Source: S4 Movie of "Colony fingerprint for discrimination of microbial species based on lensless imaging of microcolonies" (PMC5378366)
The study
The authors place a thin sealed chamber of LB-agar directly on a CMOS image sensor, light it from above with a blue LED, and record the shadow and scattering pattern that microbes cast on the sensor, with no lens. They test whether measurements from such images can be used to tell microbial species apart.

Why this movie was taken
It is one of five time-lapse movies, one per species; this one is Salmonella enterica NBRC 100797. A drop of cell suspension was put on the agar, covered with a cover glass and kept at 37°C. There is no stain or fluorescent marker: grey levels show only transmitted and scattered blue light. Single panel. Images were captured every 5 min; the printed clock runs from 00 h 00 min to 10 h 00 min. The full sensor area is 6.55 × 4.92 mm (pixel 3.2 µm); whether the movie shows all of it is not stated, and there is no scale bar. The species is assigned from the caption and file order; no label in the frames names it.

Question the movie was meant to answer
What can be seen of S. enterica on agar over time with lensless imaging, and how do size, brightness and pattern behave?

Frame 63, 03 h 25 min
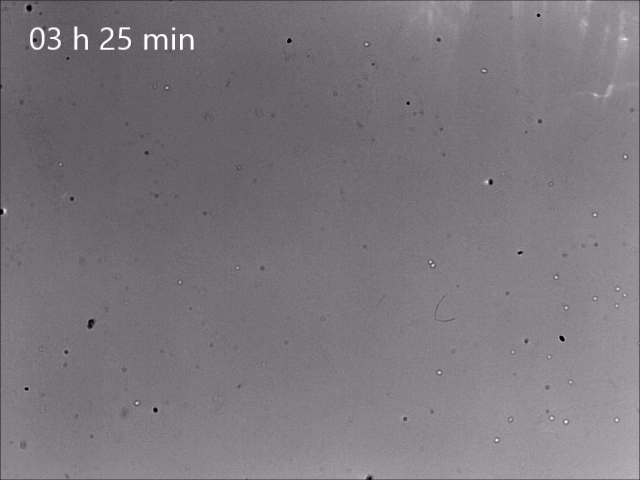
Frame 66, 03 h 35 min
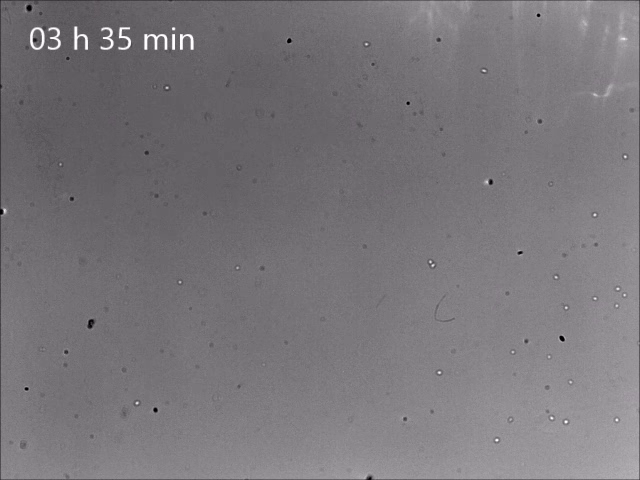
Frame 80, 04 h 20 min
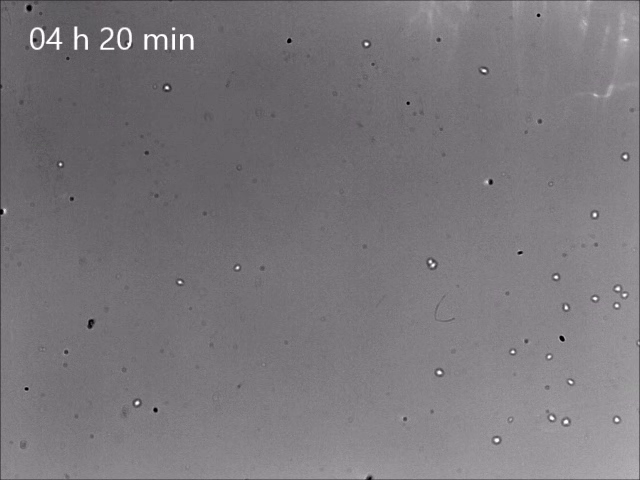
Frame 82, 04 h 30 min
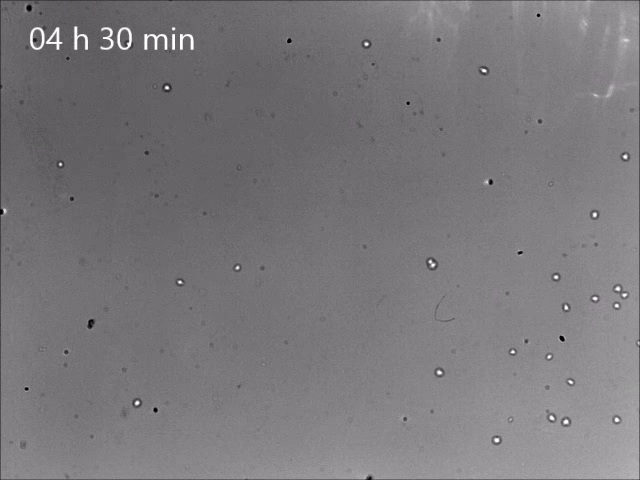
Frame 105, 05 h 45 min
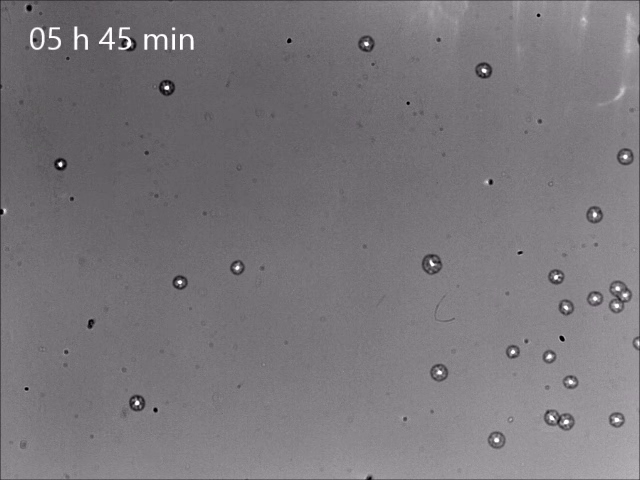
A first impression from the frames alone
A later, paler colony ends wider than its earlier, darker neighbour. Seen: the right-hand colony of this pair is the weaker spot when the colonies first appear. The two are similar in width in the middle hours. By the end the late colony looks clearly wider, but its interior is paler and has a broad light margin. The left one stays compact and dark. The notes record the optical difference and the late start separately, but not the reversal of rank. Inference: the late founder may build a flatter, faster-spreading mound (thinner gap, wetter film, or a heritable surface or motility variant), trading height for width. If so, projected area would rank these two colonies wrongly for biomass. They are close neighbours, so bulk nutrient supply and lighting should be similar.

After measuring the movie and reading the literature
Later, paler Salmonella colony overtakes its neighbour in width
In one pair of neighbouring Salmonella colonies, the one first seen about six minutes later ends 11% wider but blocks no more light; the cause is untested, and height was not measured.

No colony height, agar-glass gap or inheritance could be tested, so the cause is open. What is seen is one pair in one movie.

The right colony becomes visible 6-7 minutes after the left, trails by up to 2.8 µm in radius, draws level near 5 h 50 and ends 19 µm wider (191 against 172 µm). The crossing holds at all four thresholds and for the dark rim itself, so edge diffraction does not create it. The wider colony is paler: mean light loss 0.29 against 0.37. Summed light loss is a tie on one measure and 7-21% lower in the right colony on two others. So the wider colony does not block more light.

The first reader assumed close neighbours share conditions. The field suggests otherwise: 4 of 4 left-side colonies spread at 28-30 µm/h and are dark; 4 of 4 mid-field ones spread at 35-38 and are paler. The pair straddles this step, and the left colony is widest toward mid-field. I drew those groups after seeing the data. Crowding is nearly equal for the two.

Position alone falls short. The right colony is the fastest of 17 in both windows tested, advancing at 34 µm/h late on when the next fastest manages 27. With early size, crowding and position fitted on the other colonies it still spreads 8.8 µm/h faster than predicted (rank 1 of 17), ends wider (rank 2) and is second palest. Its final width is unremarkable when position alone is fitted (rank 7). These fits are fragile at 17 colonies. I put mainly position at about 45% and a founder or very local effect at about 30%. 'Flatter' remains an inference: darkness also falls steadily across the field, and optics may add to it.

Crossing width curves are ordinary: 26 of 136 pairs here and all 4 other movies. The later-wider-paler kind is 7 of 136 pairs here, with only two winners, and occurs in 2 of 4 other movies, all other species. Area and light loss mostly agree in this field (rho 0.72-0.83; 11-17 discordant pairs of 136), so the first reader's warning about area applies to a minority of pairs and concerns light loss, not biomass.

The paper's S5D plot already shows crossing curves, including two close to these, without comment; Fig 3 and S7 do not show it. The nearest opened result is Serratia on soft and stiff gels, where height was measured. What is left as new is a single well-measured pair within one chamber.

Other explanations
(1) Founder or heritable difference, or a sub-millimetre local patch peculiar to R: about 30%. For: R's residuals and top speed in both windows. Against: n=1, no restreaking, left and mid-field groups also differ as groups. (2) Crowding or nutrient competition: about 15%. For: final size falls with crowding over 17 colonies (rho -0.62, p 0.008). Against for this pair: crowding 1.15 vs 1.22, same nearest-neighbour distance, and L grows furthest on sides facing R; colonies outside the field are unseen. (3) Optical artefact: about 5% for the width reversal (the rim and all four thresholds cross), but perhaps 30% as a contributor to paleness, since darkness falls with x (rho -0.82) and background brightness varies. (4) Late start, later saturation: the 6-7 min lag is too small for the higher speed from frame 93 on, about 5%.

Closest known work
Nearest: PMC9802340 (opened): Serratia colonies on soft gels about 25 µm tall and slower, on stiff gels about 5 µm tall and faster, by interferometry, with grey level tied to density and height. Same pale-wide/dark-narrow trade-off, but between substrates and with height measured. LEFT AS NEW here: one time-resolved pair of sibling colonies in one chamber, without height. PMC5378366 (source, opened): crossing area curves plotted, not discussed; no darkness comparison. PMC4208374 (opened): E. coli between agarose and glass; elasticity, friction and perhaps glass adhesion set the area at the 2D-to-3D switch; much earlier stage. PMC3498271 (opened): monolayer ring around a multilayer core in E. coli O157:H7; a possible basis for a pale margin. PMC7528005 (opened): S. aureus appearance time and space per colony; endpoint size misjudges appearance time; no thickness. PMC4664638 (review, opened): log area or volume tracks viable counts; variable lag and spacing set size. PMC11778734 (opening only): light transmission to quantify growth on agar.

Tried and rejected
First profile code left empty radial bins that gave false edges of 5.7 px; those radii are discarded and replaced by interpolated sampling. The paper's Otsu area was not reproduced; four thresholds and the rim were used. Mutual inhibition, tested by sector radii, is not supported for L. Late/early background maps show no visible drop edge or film boundary between the colonies. The wider claim that area misranks colonies for light loss was counted and is narrow: 11-17 of 136 pairs are discordant, and area and light loss agree overall (rho 0.72-0.83). S4D's colony could not clearly be matched to this pair. Dark specks varied too much in contrast to map optics. Not possible from the movie: height, gap, restreaking.

